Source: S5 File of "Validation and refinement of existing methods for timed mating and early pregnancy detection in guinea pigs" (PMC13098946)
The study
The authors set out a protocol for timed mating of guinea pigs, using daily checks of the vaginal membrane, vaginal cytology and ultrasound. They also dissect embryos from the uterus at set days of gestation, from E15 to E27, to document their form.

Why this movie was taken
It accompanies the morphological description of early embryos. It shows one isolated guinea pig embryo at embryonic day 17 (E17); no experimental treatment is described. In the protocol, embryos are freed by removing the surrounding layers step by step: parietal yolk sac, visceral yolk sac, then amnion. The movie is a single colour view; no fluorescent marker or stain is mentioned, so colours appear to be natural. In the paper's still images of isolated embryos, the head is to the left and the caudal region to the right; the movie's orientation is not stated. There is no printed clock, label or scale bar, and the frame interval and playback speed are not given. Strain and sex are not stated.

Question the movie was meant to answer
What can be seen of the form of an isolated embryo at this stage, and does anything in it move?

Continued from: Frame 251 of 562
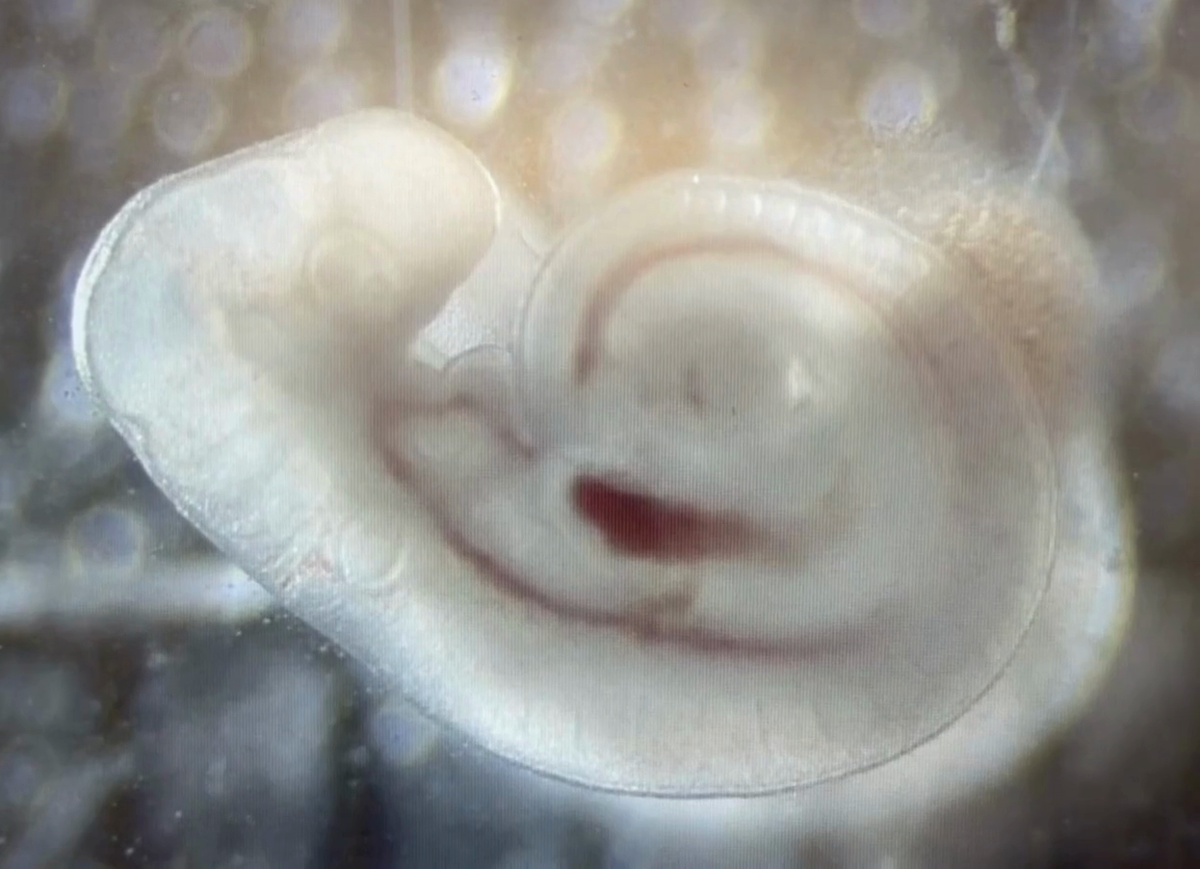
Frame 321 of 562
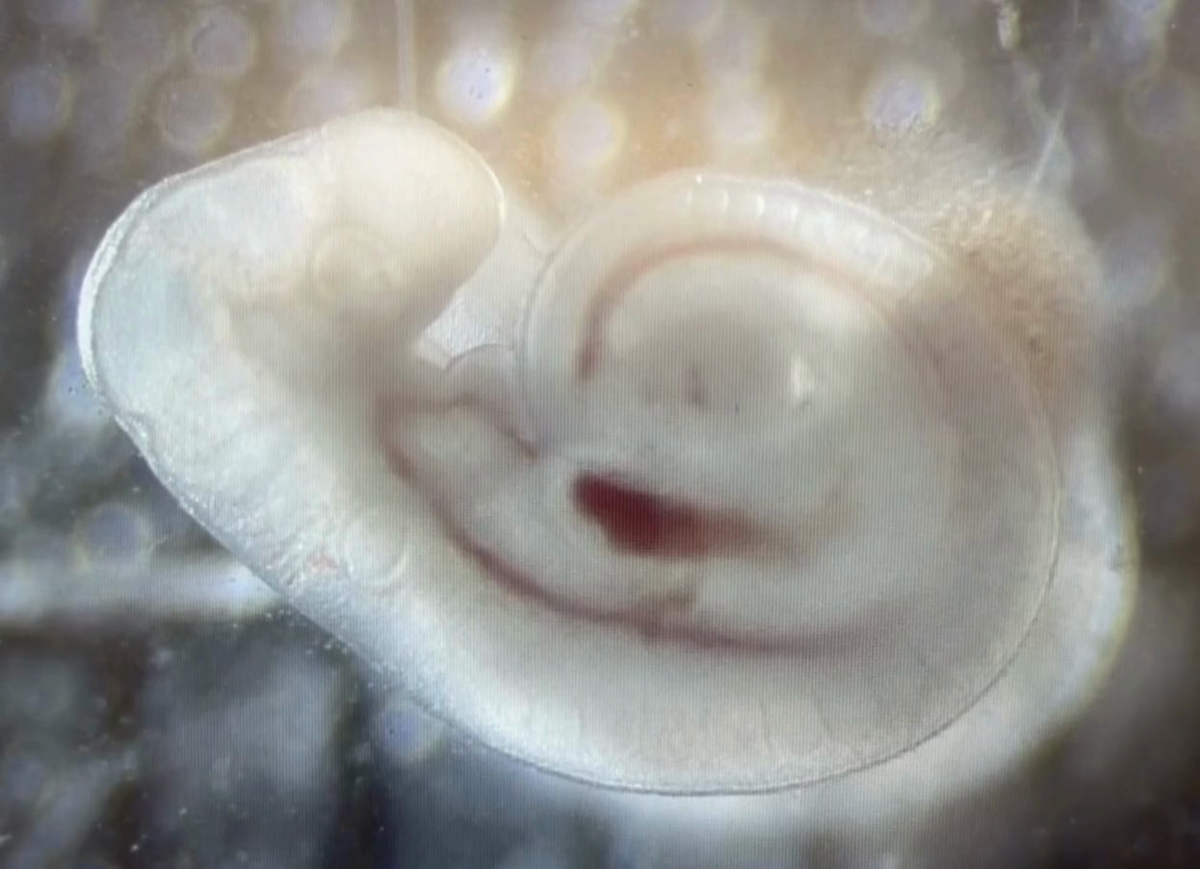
The heart completes its relaxation and settles into another long pause. The last of the tailward fullness fades by about frame 270, and from then on the pool keeps its blunt, dense head end and pale taper without a new contraction. This repeats the sequence after the first beat: quick displacement, slow return, then rest. The trunk, arch and tail vessels hold the same filling.

The hindbrain also keeps its form. Its faint cross-ridges stay regularly spaced from the midbrain–hindbrain notch toward the probable otic vesicle. In other vertebrate embryos the otic vesicle forms beside the caudal rhombomeres, so this arrangement supports both readings. The blood-tinged patch near that vesicle neither spreads nor fades. If it is a small bleed, it is not visibly continuing, as expected with such weak, rare beats behind it, but a blood-filled capillary network would look just as steady.

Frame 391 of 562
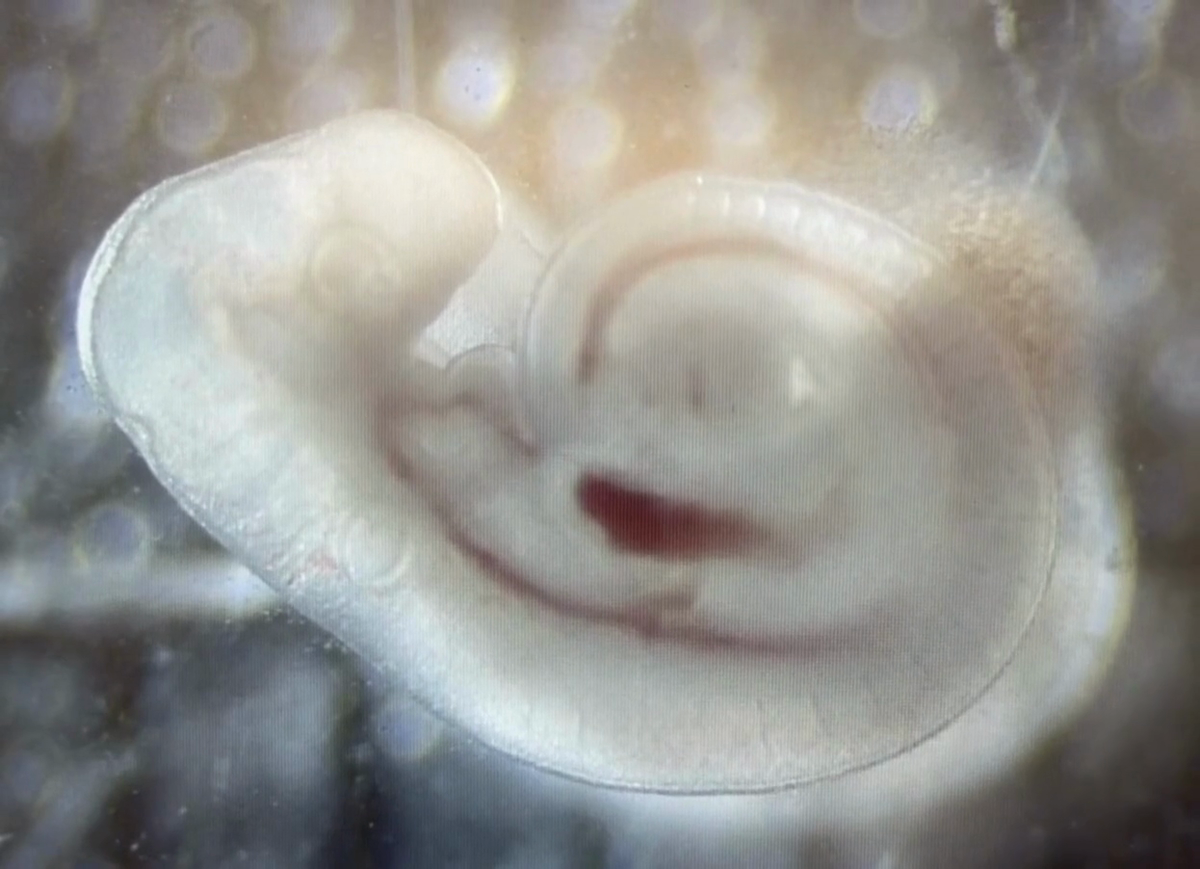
The heart beats a third time. Starting near frame 364, the head end of the pool thins and draws back from the arches within about ten frames, while the tailward part fills and its edge extends by roughly a seventh of the pool's length; the change peaks near frame 373. By the end the blood is a little under halfway back. The onset comes about 169 frames after the second beat, almost the same interval as between the first two. Such even spacing points to a surviving pacemaker rather than random twitches. In mammals the dominant pacemaker lies in the sinus venosus region [PMC6481585], but its site cannot be seen here.

The arch vessel, the spur, the presumed aorta and the tail vessel stay in place and show no pulse, so a camera or dish shift cannot explain the movement and the beat has no visible effect on vessel filling. The head and body wall do not move.

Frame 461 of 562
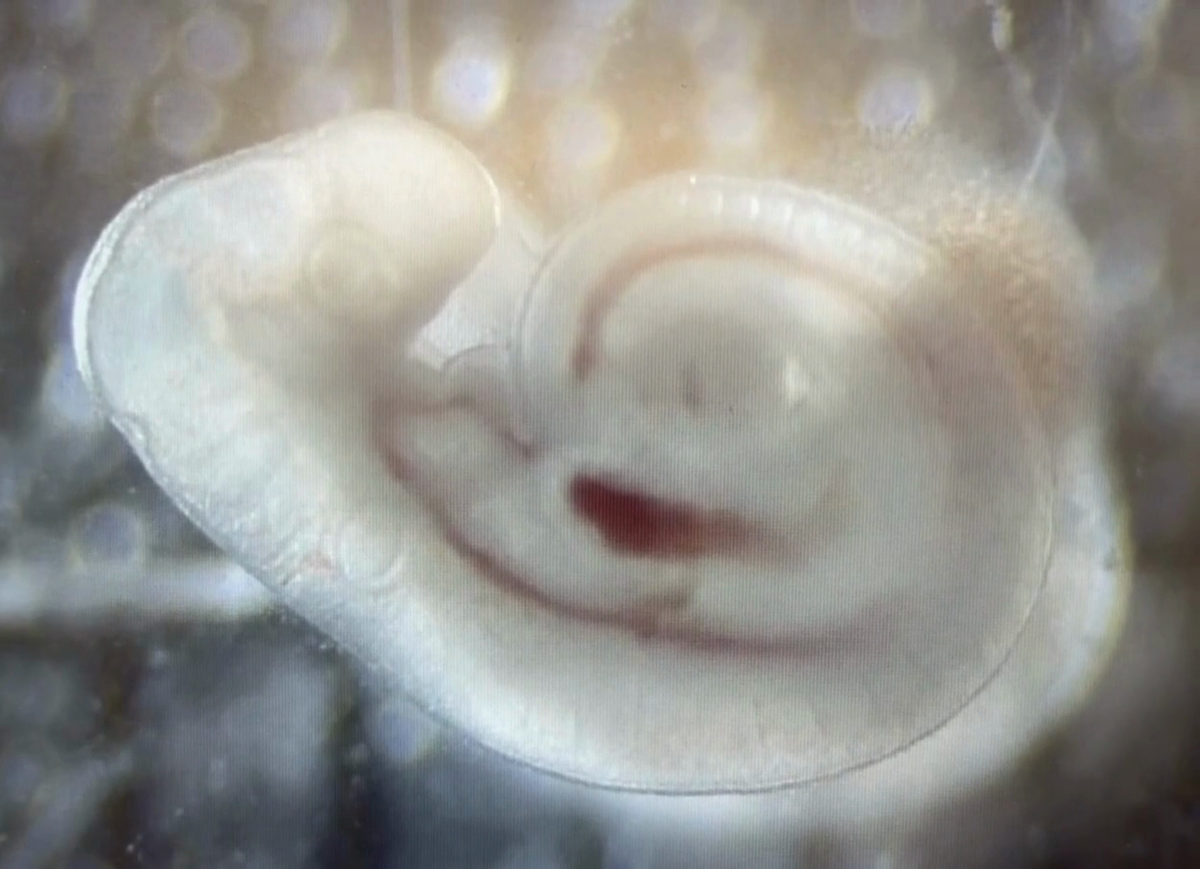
The heart relaxes from its third beat and returns to rest. The dense tailward part of the pool thins back into a taper, reaching its halfway point near frame 397 and most of its resting form by about 430, while the blunt head end refills toward the arches. The recovery follows nearly the same course as after the second beat, again much slower than the stroke. The camera or dish shifts in the same period, but the pool's change remains when that shift is allowed for.

The trunk, arch and tail vessels keep their filling, so neither contraction nor relaxation produces a visible pulse. Blood therefore seems to slosh between the two ends of the pool. In a heart without competent valves and with its extraembryonic circuits cut, much of each stroke could go backward, though flow direction inside the deeper chambers is hidden. The hindbrain ridges, otic vesicle and blood-tinged patch hold their relative positions, with no flexing of the head.

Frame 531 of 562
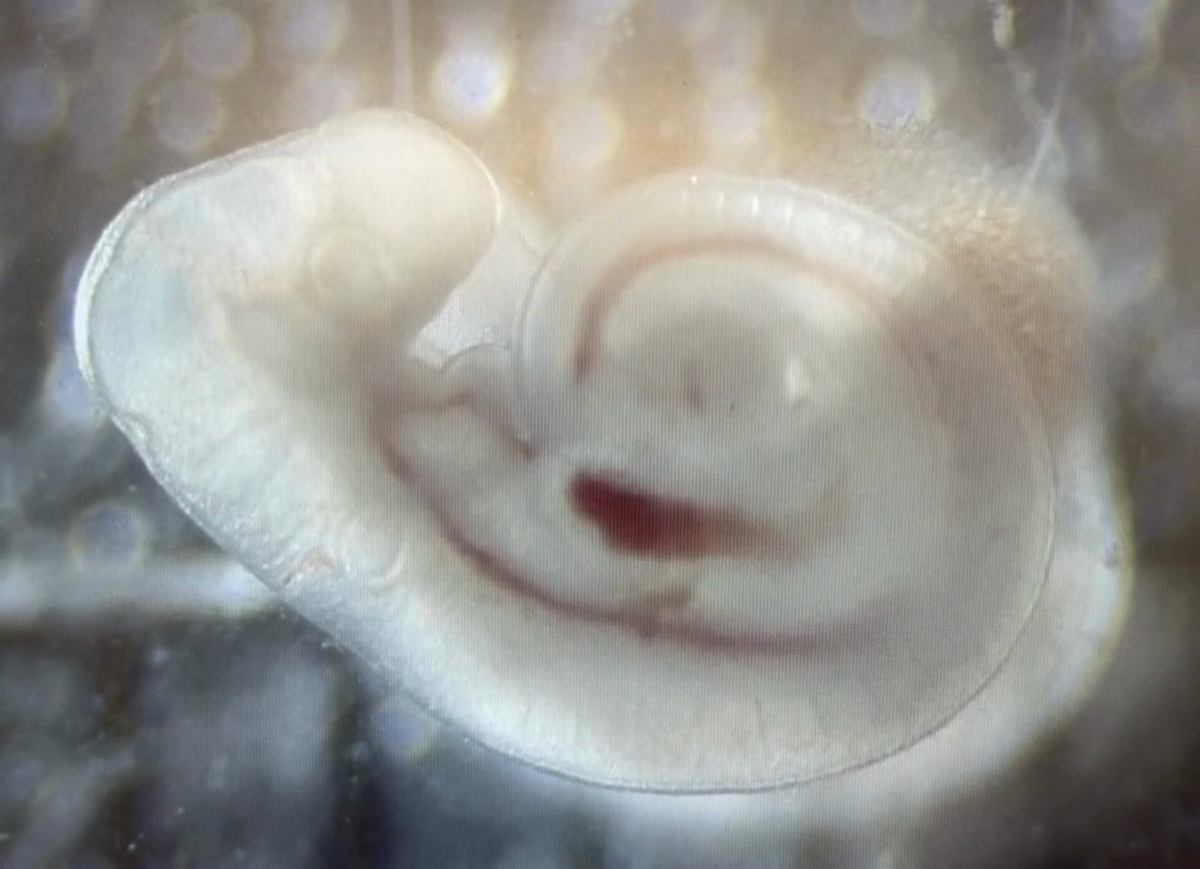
The heart is in its third long pause between beats. The pool keeps its dense, blunt head end and tailward taper, with only small variations and no completed squeeze or refill; in the last frame its tailward part may just be starting to darken. With the interval between beats near 170 frames, a quiet stretch of this length is expected and does not mean that the heart has stopped.

The pool's lasting sharp head-end edge suggests that a wall, probably of a heart chamber or large vein, confines the red cells, because blood leaking freely into the body cavity would be expected to spread. Its fading tailward end may simply lie deeper under tissue.

The trunk, arch and tail vessels keep their filling, and the hindbrain ridges, otic vesicle and nearby blood-tinged patch hold their spacing. The embryo shows no independent body movement.

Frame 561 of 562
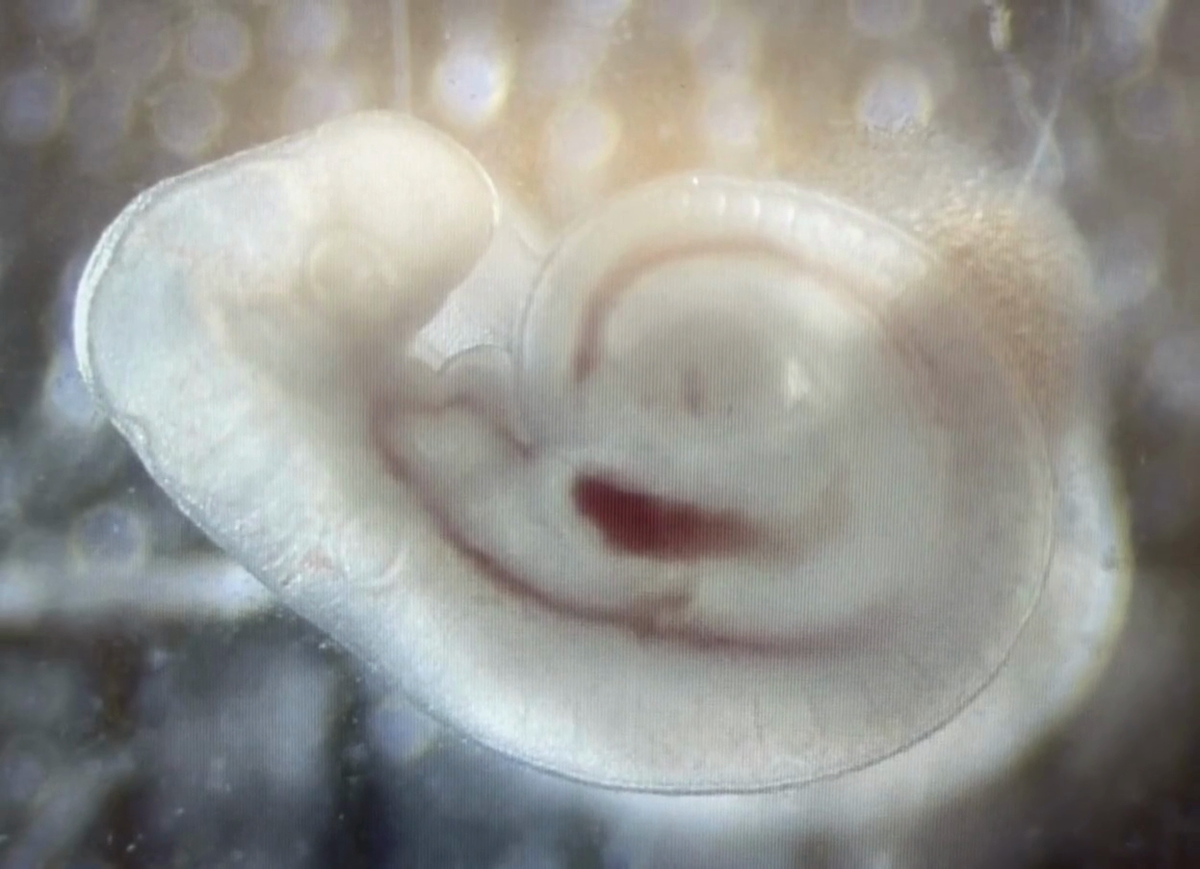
The heart beats a fourth time. Right at the start of this stretch and within about ten frames, the blunt head end of the pool thins and draws back from the arches while the part toward the tail fills, peaking near frame 541; then the blood starts back and is about halfway by the end. The beat comes about 167 frames after the third, so four contractions have followed one another at nearly equal intervals with the same direction and size. The heart therefore keeps a slow, regular rhythm, without visible weakening across the movie.

The trunk, arch and tail vessels keep their filling, so no pulse is visible beyond the pool; how much blood, if any, each beat ejects remains unknown. The contracting wall is not resolved, so whether the moving part is ventricle, atrium or venous inflow stays open. The brain, otic vesicle, somites and curled tail end the movie as they began, with no flexing.

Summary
At E17, the guinea pig embryo is building its main organs, and its heart must move blood between the body and the extraembryonic tissues. Frame 1 shows a flexed embryo with brain vesicles, a ringed eye rudiment, a probable otic vesicle, pharyngeal arches and tail somites. Haemoglobin reveals a probable dorsal aorta along trunk and tail, an arch vessel, and a dense pool in a heart chamber or its venous inflow.

The heart beats four times, starting near frames 26, 197, 364 and 531. In each beat the head end of the pool thins and draws back from the arches while its tailward part fills, within about ten frames. The blood then returns over several tens of frames (halfway about 10–25 frames after the peak), and the heart rests until the next stroke. The midpoints of the strokes are 170, 169 and 167 frames apart, and their size hardly varies. The pool's total blood signal does not fall during a stroke, and the trunk, arch and tail vessels show no pulse, so blood is shifted within the pool without visible ejection. The body does not flex; the slow slide of the whole view is mostly camera or dish movement.

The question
The movie answers both parts. Form is clear: frames 1, 231 and 561 show the flexed head, midbrain–hindbrain notch, eye and otic rudiments, arches, curled tail with somites, and major blood-filled vessels, all keeping their arrangement.

One thing moves: the blood in the heart or its inflow, in a slow, regular beat (frames 26–40, 197–208, 364–373, 531–541). No head, trunk or tail movement is visible. The chamber wall is not resolved, so which chamber contracts is uncertain, and steady flow in evenly filled vessels cannot be excluded. Real times are unknown because the frame interval is not given. If the file plays in real time at 25–30 frames per second, the rate would be about 9–11 beats per minute, far below the roughly 109 per minute of E9.5 mouse embryos cultured at 37 °C [PMC3229565].

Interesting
1. The heart keeps an even rhythm but produces no visible vessel pulse (all four beats). High confidence in the rhythm; low in the reason for the missing pulse, which could be weak contraction, backward flow after the extraembryonic circuits were cut, or vessels that hide flow by staying filled. The slowness, if real, could come from cooling or low oxygen; in cultured E9.5 mouse embryos hypoxia alone lowered the rate by only about 16% [PMC3229565]. Timed high-speed imaging during rewarming and reoxygenation would separate these, and Doppler optical coherence tomography would show flow direction and the chamber involved.

2. Hindbrain cross-ridges lead toward the probable otic vesicle (frames 229–321), as rhombomeres would. Moderate confidence. In situ hybridisation for Egr2 and Hoxb1, with a Pax2 otic marker, would identify segments and vesicle. The adjacent blood-tinged patch could be capillaries or a small bleed; endothelial staining would distinguish them.

3. The eye has concentric rings without obvious dark pigment (frames 41, 561). This could be an optic cup around a lens before retinal pigmentation, or an unpigmented strain. Moderate confidence in the eye, low in the cause. Sections, lens crystallin and MITF staining, and older littermates of known coat genotype would decide.

